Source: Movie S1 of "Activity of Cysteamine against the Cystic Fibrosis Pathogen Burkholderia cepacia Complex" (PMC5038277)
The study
The authors test cysteamine, alone and combined with standard cystic fibrosis antibiotics, on clinical isolates and type strains of the Burkholderia cepacia complex, using broth microdilution, checkerboard and biofilm assays.

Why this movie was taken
It follows a static crystal violet plate assay with imaging under shear flow. B. cenocepacia clinical strain CFSYN 1112 was seeded into a BioFlux 200 microfluidic plate in cation-adjusted Mueller-Hinton broth, with or without 128 µg/ml cysteamine, a concentration below the MIC100. Medium ran through the capillaries at 37 µl/h (0.4 dyne) for 20 h. Images are greyscale transmitted light from an Axiovert 40CFL microscope; no fluorescent marker or stain is mentioned. The view shows three horizontal bands separated by dark lines. No labels are printed, and the paper does not say which band is treated, which is untreated, or whether the middle band is a channel or the space between channels. Frame interval and scale are not given, and no clock is printed.

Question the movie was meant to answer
How does bacterial attachment and biofilm growth under flow compare between channels with and without cysteamine over the run?

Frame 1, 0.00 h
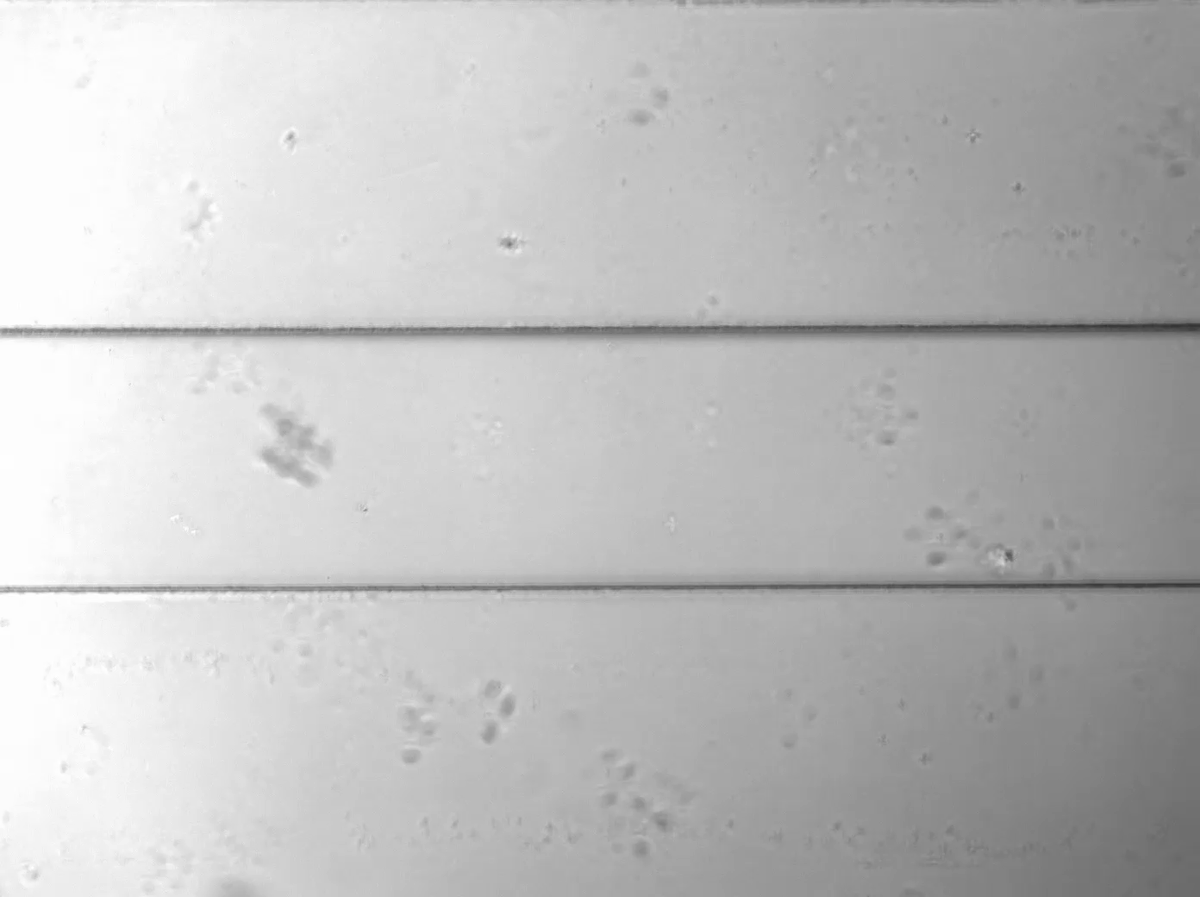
Burkholderia cenocepacia, a motile Gram-negative rod that infects cystic fibrosis airways, is meeting a surface under continuous flow. In such systems, free cells swim or drift to the wall, attach first loosely and then firmly, divide, and bind their daughters together with exopolysaccharide, protein and extracellular DNA. Flow brings nutrients and oxygen but carries away poorly anchored cells, so biomass reflects attachment plus growth minus detachment. Cysteamine, a small aminothiol, is present in some channels below the concentration needed to stop growth completely. The test is therefore whether it weakens attachment, slows division or disturbs the matrix; biomass alone would not separate these.

At the start no biofilm is evident: all three bands are largely clear, with no continuous layer, streamers or raised colonies scattering the transmitted light. The scattered spots and the blurred cluster in the middle band could be seeded aggregates, but several look too large for single rods if the channels are a few hundred micrometres wide, and are probably marks on the plate or out-of-focus material. Individual seeded cells may be present but unresolved. The bands look similarly sparse, so nothing yet identifies the treated one; growth, or its absence, will also show whether the middle band carries bacteria.

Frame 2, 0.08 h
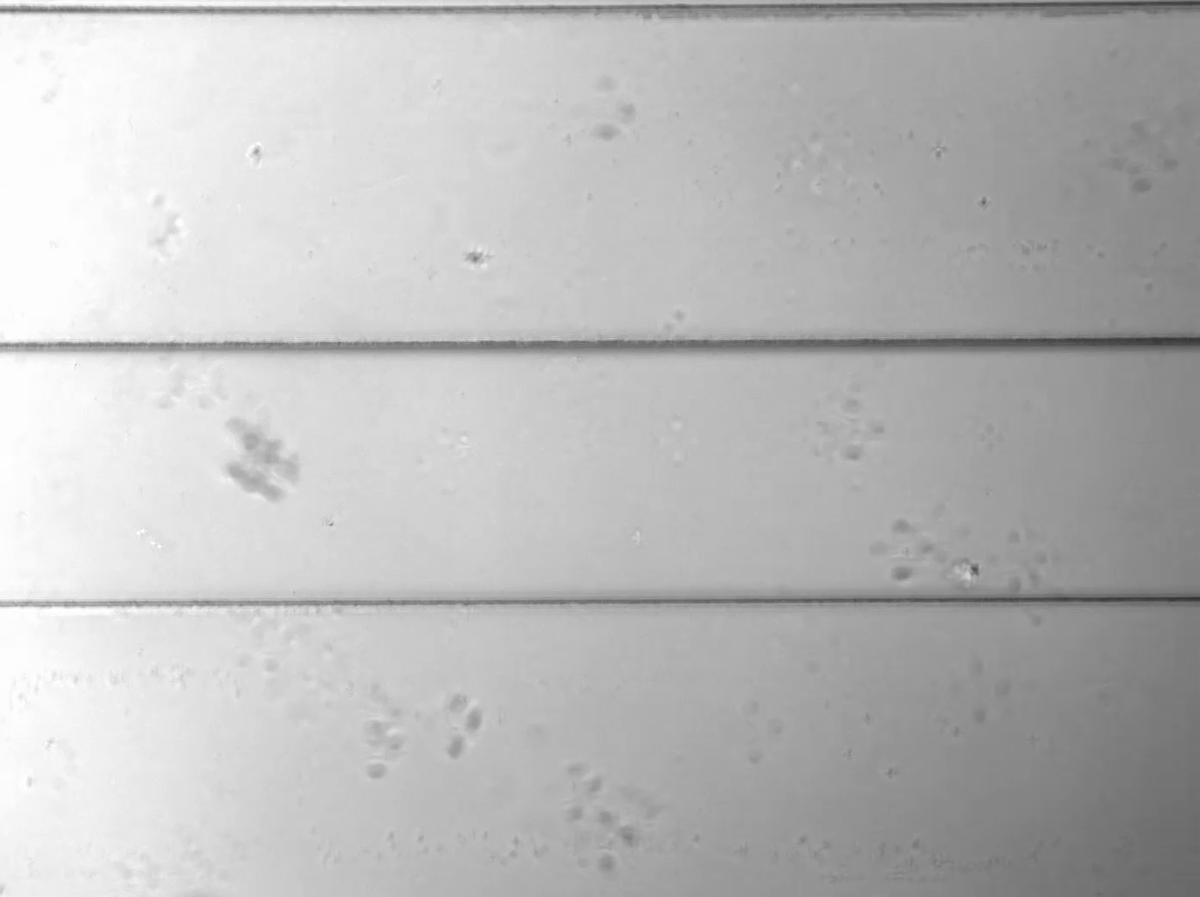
The bacteria have built no visible biofilm in these first five minutes: each band stays as clear as before, with no new layer or spreading colony. That is expected, because a five-minute interval is short compared with a bacterial doubling, which for *B. cenocepacia* in rich broth usually takes on the order of an hour or more. Early attachment of single rods could be under way without being resolved at this magnification.

The spots and the blurred middle cluster have kept their shapes and spacing and moved by the same amount as the channel walls, so the plate shifted; flow did not carry them. They are therefore fixed to the device, which strengthens the reading that many are marks on the plate, although firmly stuck aggregates would behave the same way. No band has gained material over another, so cysteamine's effect cannot be judged yet.

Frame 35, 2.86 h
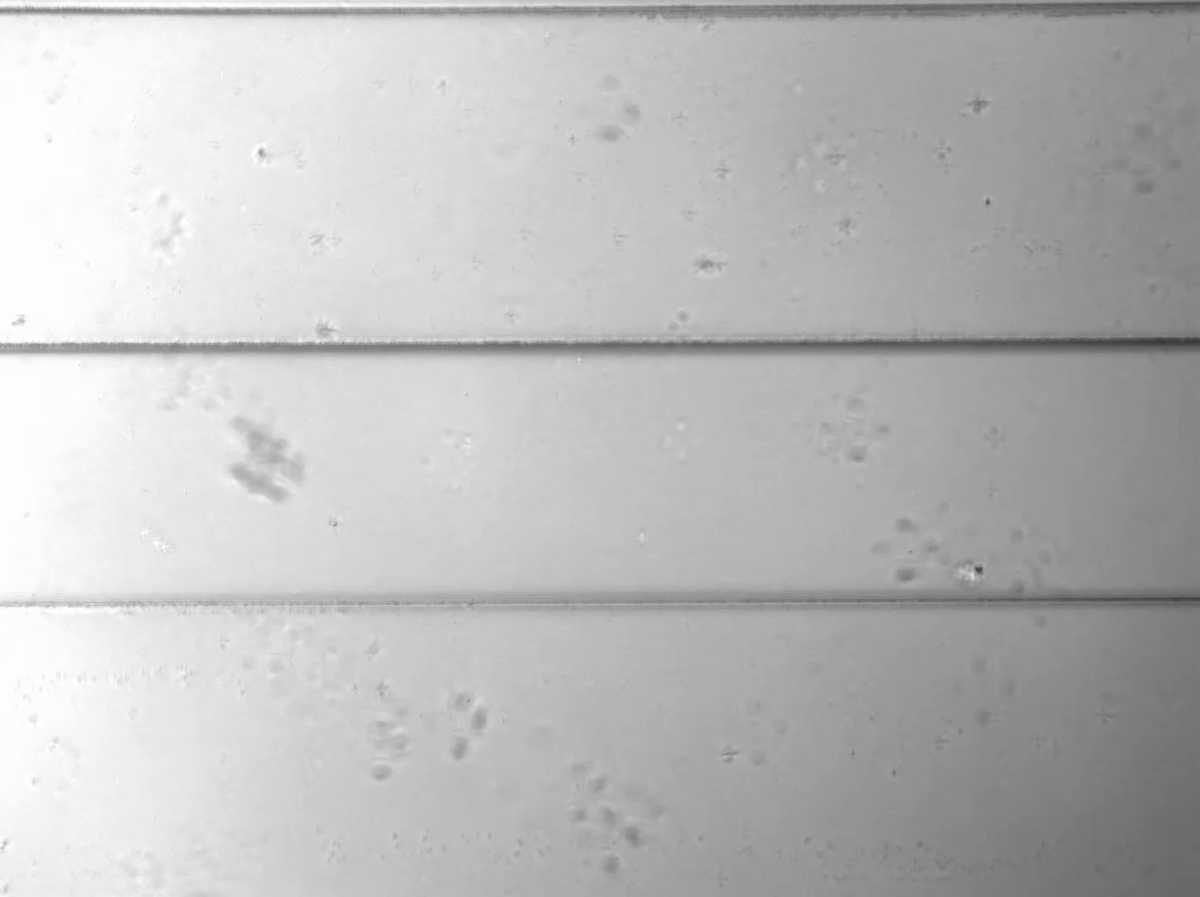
The bacteria have probably begun colonising the outer two bands, most clearly the upper one, where small, rough clumps now dot the previously clear surface. Two routes seem to be at work. One clump in the upper band started as a faint speck within the first hour and slowly enlarged in place, as expected if anchored cells divide and hold their daughters, perhaps while also catching passing cells. Another, beside the wall below it, appeared within a single five-minute interval at about 2.0 h, far too fast for division, so a ready-made aggregate almost certainly landed there; it then slipped a little way along the wall.

A dark speck in the upper band turned on its anchor and crept the same way until 1.43 h. By 1.51 h it was gone and a similar body sat about two-thirds of a channel width farther along, so it probably broke loose and was recaptured, which also suggests the flow direction. That speck, at least, was not a fixed plate mark as I had suggested. The blurred groups remain unchanged, so they probably are.

The lower band has gained fewer, fainter clumps; the middle has hardly changed, consistent with a gap between channels. The difference between the outer bands is still too small to assign cysteamine.

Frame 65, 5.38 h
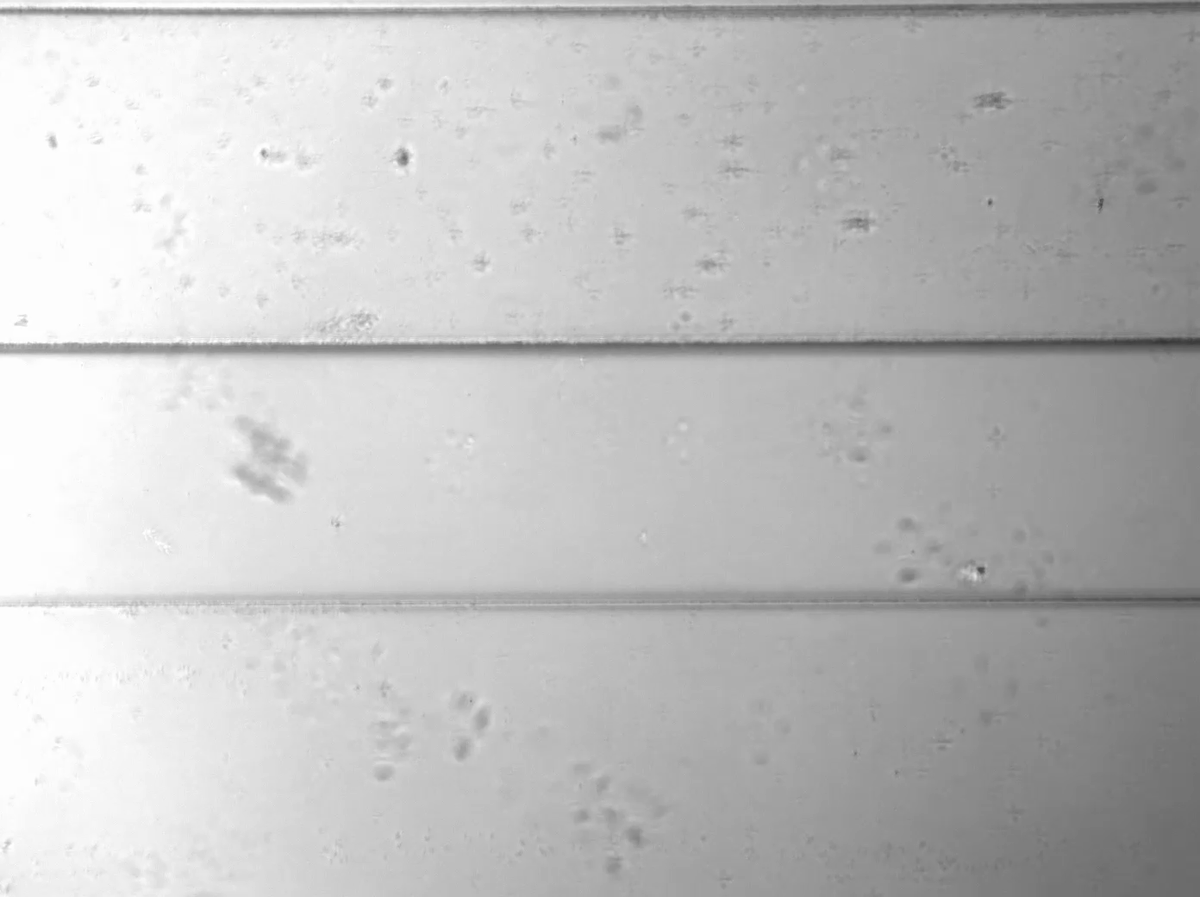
The bacteria are now clearly colonising the upper band, while the lower one gains only slightly. Many small clumps have come up across the upper surface over these two and a half hours, gradually and in scattered places, so newly darkened surface rises about fourfold, from under 1% to about 3%. That is expected if single anchored cells have divided enough to become visible, with new arrivals adding to them. Some older clumps have lengthened along the channel, and the one beside the wall loosened from a compact body into a flatter, streamwise patch. Shear probably draws daughters and weakly bound cells downstream, where they re-attach. A dense body that appears within the last 25 minutes more likely landed ready-made.

In the lower band, attachment is insecure: a distinct clump present at 2.86 h held until about 4.5 h and was gone by 5.0 h, when another was caught, only to vanish by 5.38 h. Yet several faint new specks came up and stayed, so the balance is a small gain. The middle stays unchanged, which strengthens its reading as a gap. The contrast fits cysteamine in the lower channel, but uneven seeding or flow could also produce it.

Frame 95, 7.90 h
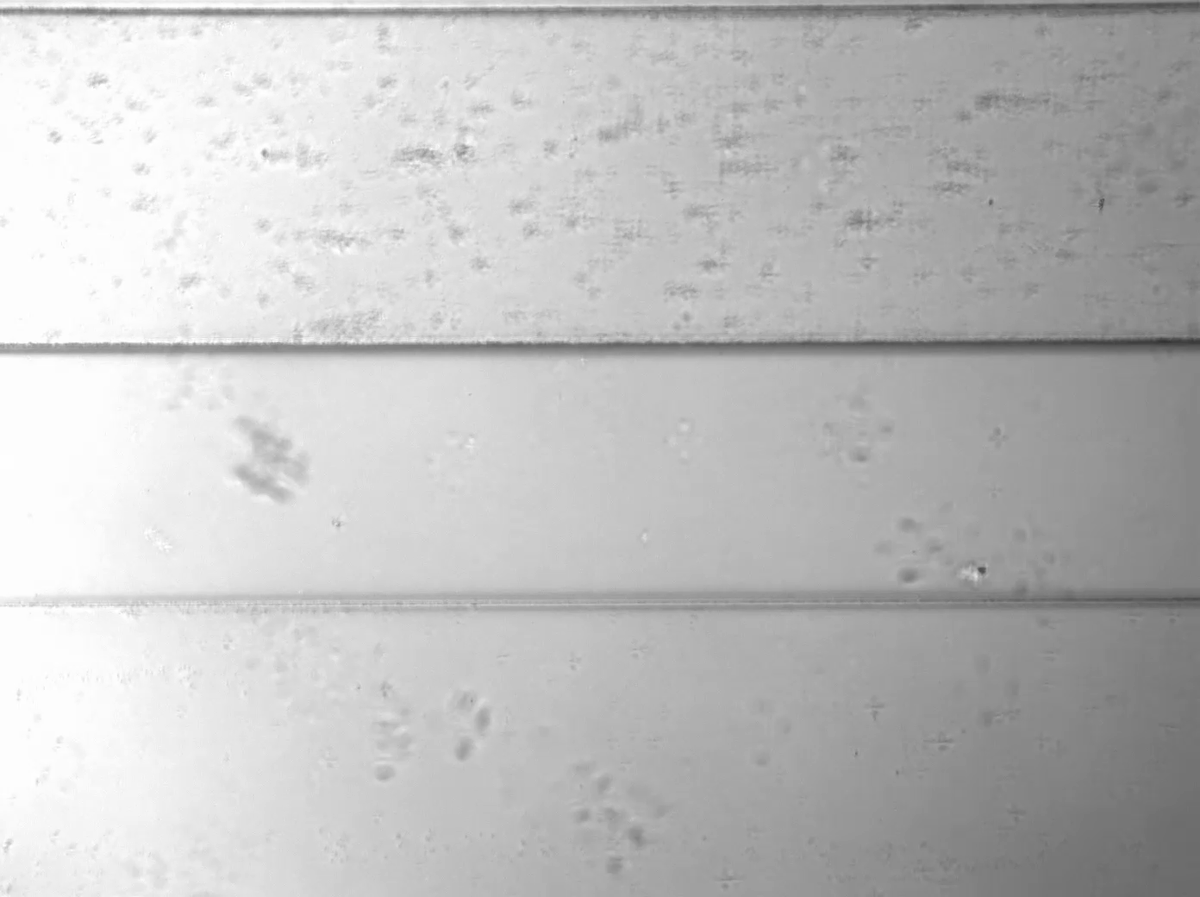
The bacteria in the upper band have moved from scattered attachment to widespread microcolony growth. Many specks present at 5.38 h have broadened in place and new ones have appeared between them, gradually throughout the interval, as expected if division of anchored cells drives most of the gain and recruitment adds some. Clear surface still separates the clumps, so there is no continuous biofilm yet.

The dense body that had probably landed ready-made did not stay compact: it loosened by about 6.2 h and by 7.1 h had become a streamwise patch with a darker clump farther along. Another compact clump spread into a similar streak. Shear probably pulls weakly bound cells along the wall, where they re-attach and divide, so aggregates may seed their surroundings.

The lower band has again gained a few faint specks, but its colonisation lags far behind: most specks already there have enlarged little, whereas typical upper-band clumps have more than doubled. That fits cysteamine limiting attachment or growth there, although treatment remains unconfirmed. The middle band is still unchanged.

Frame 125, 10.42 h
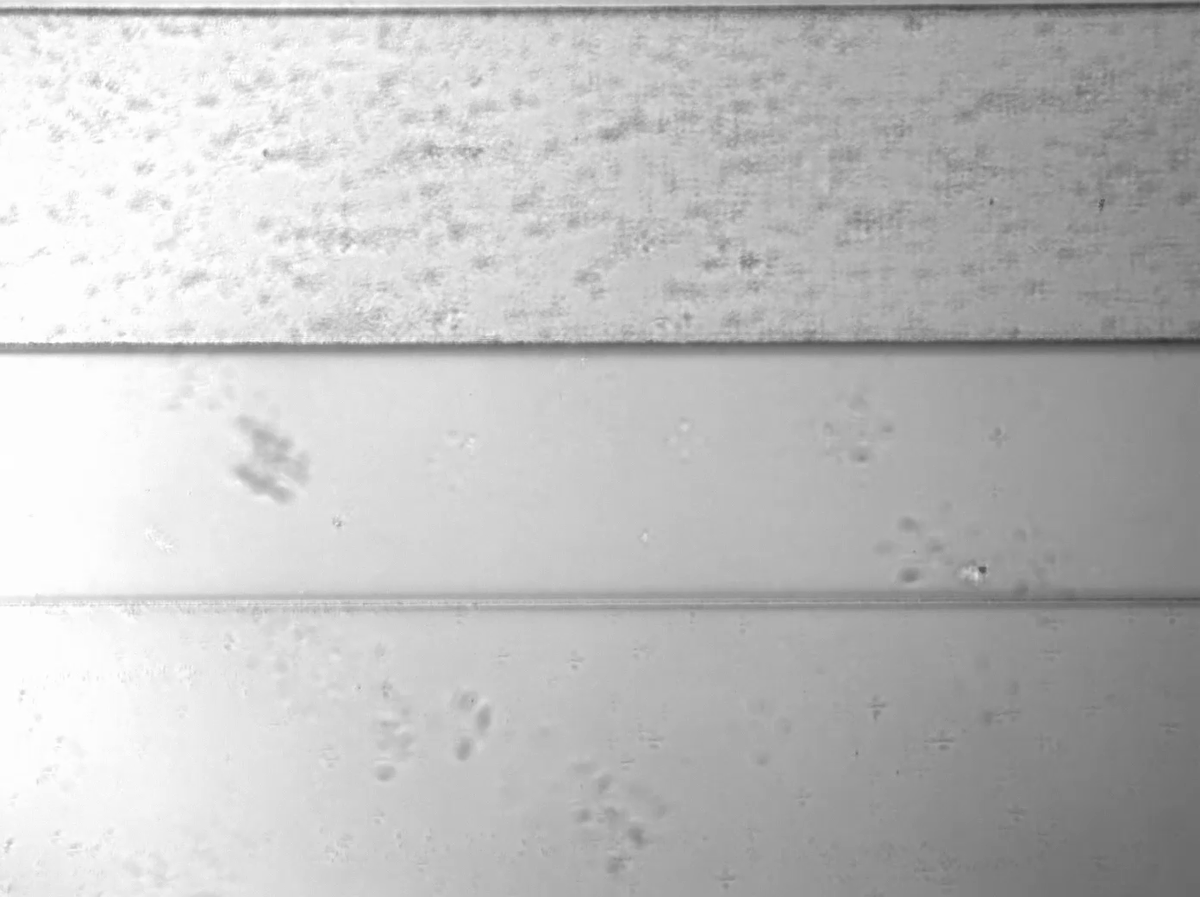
The bacteria in the upper band are now filling the surface between their microcolonies, moving from scattered clumps toward a thin, nearly continuous layer. The formerly clear gaps become steadily grainier through the interval, most evidently by 10.4 h, while the middle band stays smooth. Many older clumps broaden and blur into neighbours rather than darken, so growth is mainly spreading along the wall, not piling up. Division at colony edges probably supplies much of this cover, with cells shed upstream re-attaching in the gaps.

Exchange with the flow continues. Two compact clumps loosened into diffuse patches, a dense body beside the wall was seen only around 9.6 h, and another appeared among the microcolonies between 10.0 and 10.1 h, too abruptly for division.

The lower band gains only a few faint specks and no layer: newly darkened surface there is about 1%, against about 16% in the upper band. Its lag has widened, as expected if cysteamine suppresses attachment or growth there, but poor seeding remains possible.

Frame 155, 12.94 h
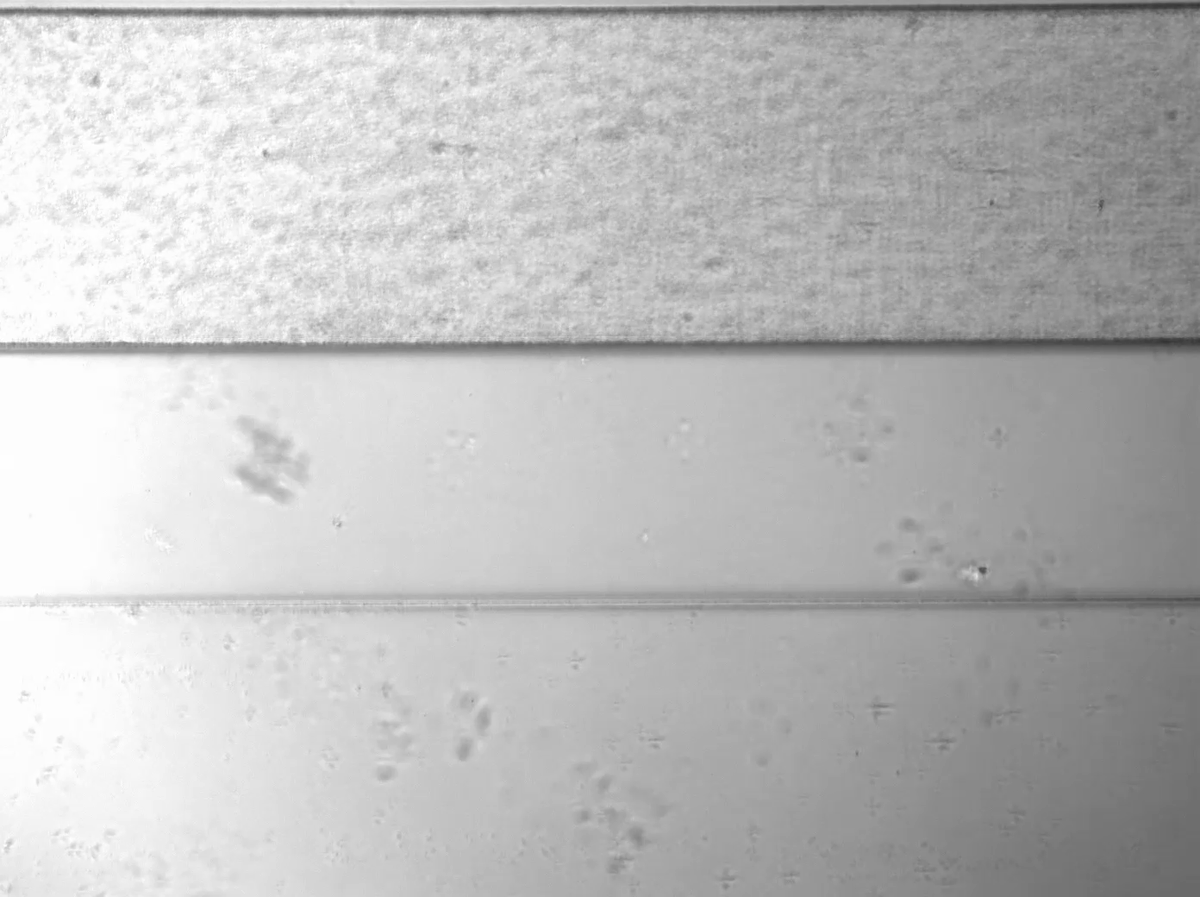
The bacteria in the upper band have closed most of the remaining gaps, turning separate microcolonies into a nearly continuous biofilm. The surface between colonies becomes steadily grainier across the interval, while older colonies lose their outlines instead of darkening. Division at the colony edges, plus re-attachment of shed cells, probably fills the gaps. The fading of dark clumps may mean the surrounding layer now matches them, or that flow has thinned them; transmitted light cannot give thickness.

Dense aggregates remain weakly held even here. The one seen at 10.42 h crept about an eighth of a channel width downstream by 10.84 h, held there, and was lost within one five-minute interval at about 11.5 h, leaving no clump behind, while smaller clumps stayed put.

The lower band still gains slowly. Some specks darken and a few new ones settle, while most older specks barely enlarge and none merges with its neighbours. If they are living cells, poor seeding alone is a weaker explanation, because typical upper-band clumps grew severalfold from similar starts: growth or daughter-cell retention is probably suppressed too, consistent with cysteamine, though treatment is unconfirmed.

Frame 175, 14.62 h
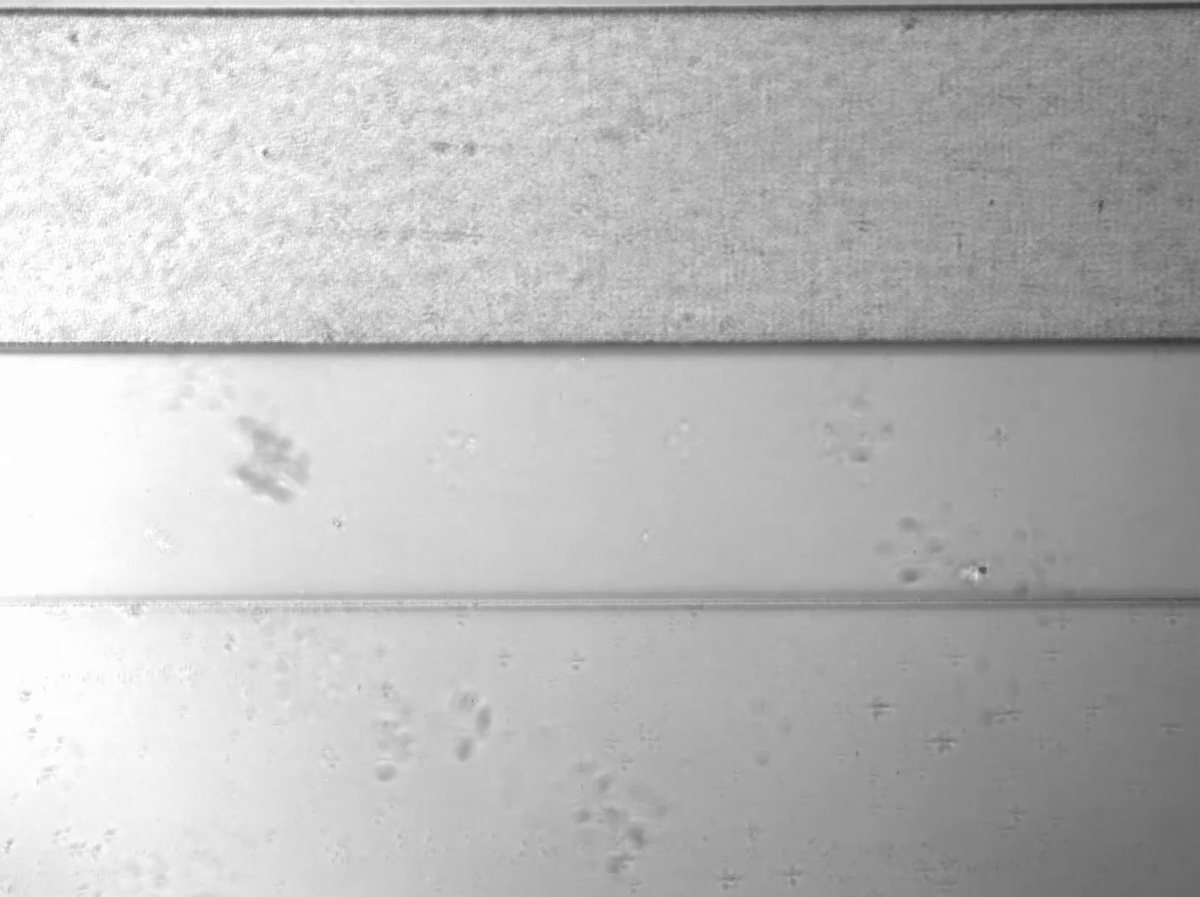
The bacteria in the upper band have passed from filling gaps to evening out a confluent biofilm. The broad mottling left by the old microcolonies fades gradually into a finer, more uniform grain, most completely in the downstream-to-mid part of the field if flow follows the earlier displacement of clumps. The channel walls and fixed marks stay sharp, so defocus does not explain it. With little free surface left, daughter cells probably fill the low areas between colonies while shear trims what protrudes; any further growth would have to be upward, which this view cannot measure.

The layer still exchanges material with the flow: one dark clump and a dense speck disappear, while a new body becomes distinct near the upper wall around 14 h and another beside the lower wall by 14.6 h. A few small dark bodies hold their places throughout, so anchorage varies.

The lower band keeps gaining slowly: more specks darken than fade, and several form small clusters or short streaks, but these remain isolated and no layer joins them. Strong but incomplete suppression by cysteamine fits, with some cells still dividing or being captured; treatment is still unconfirmed.

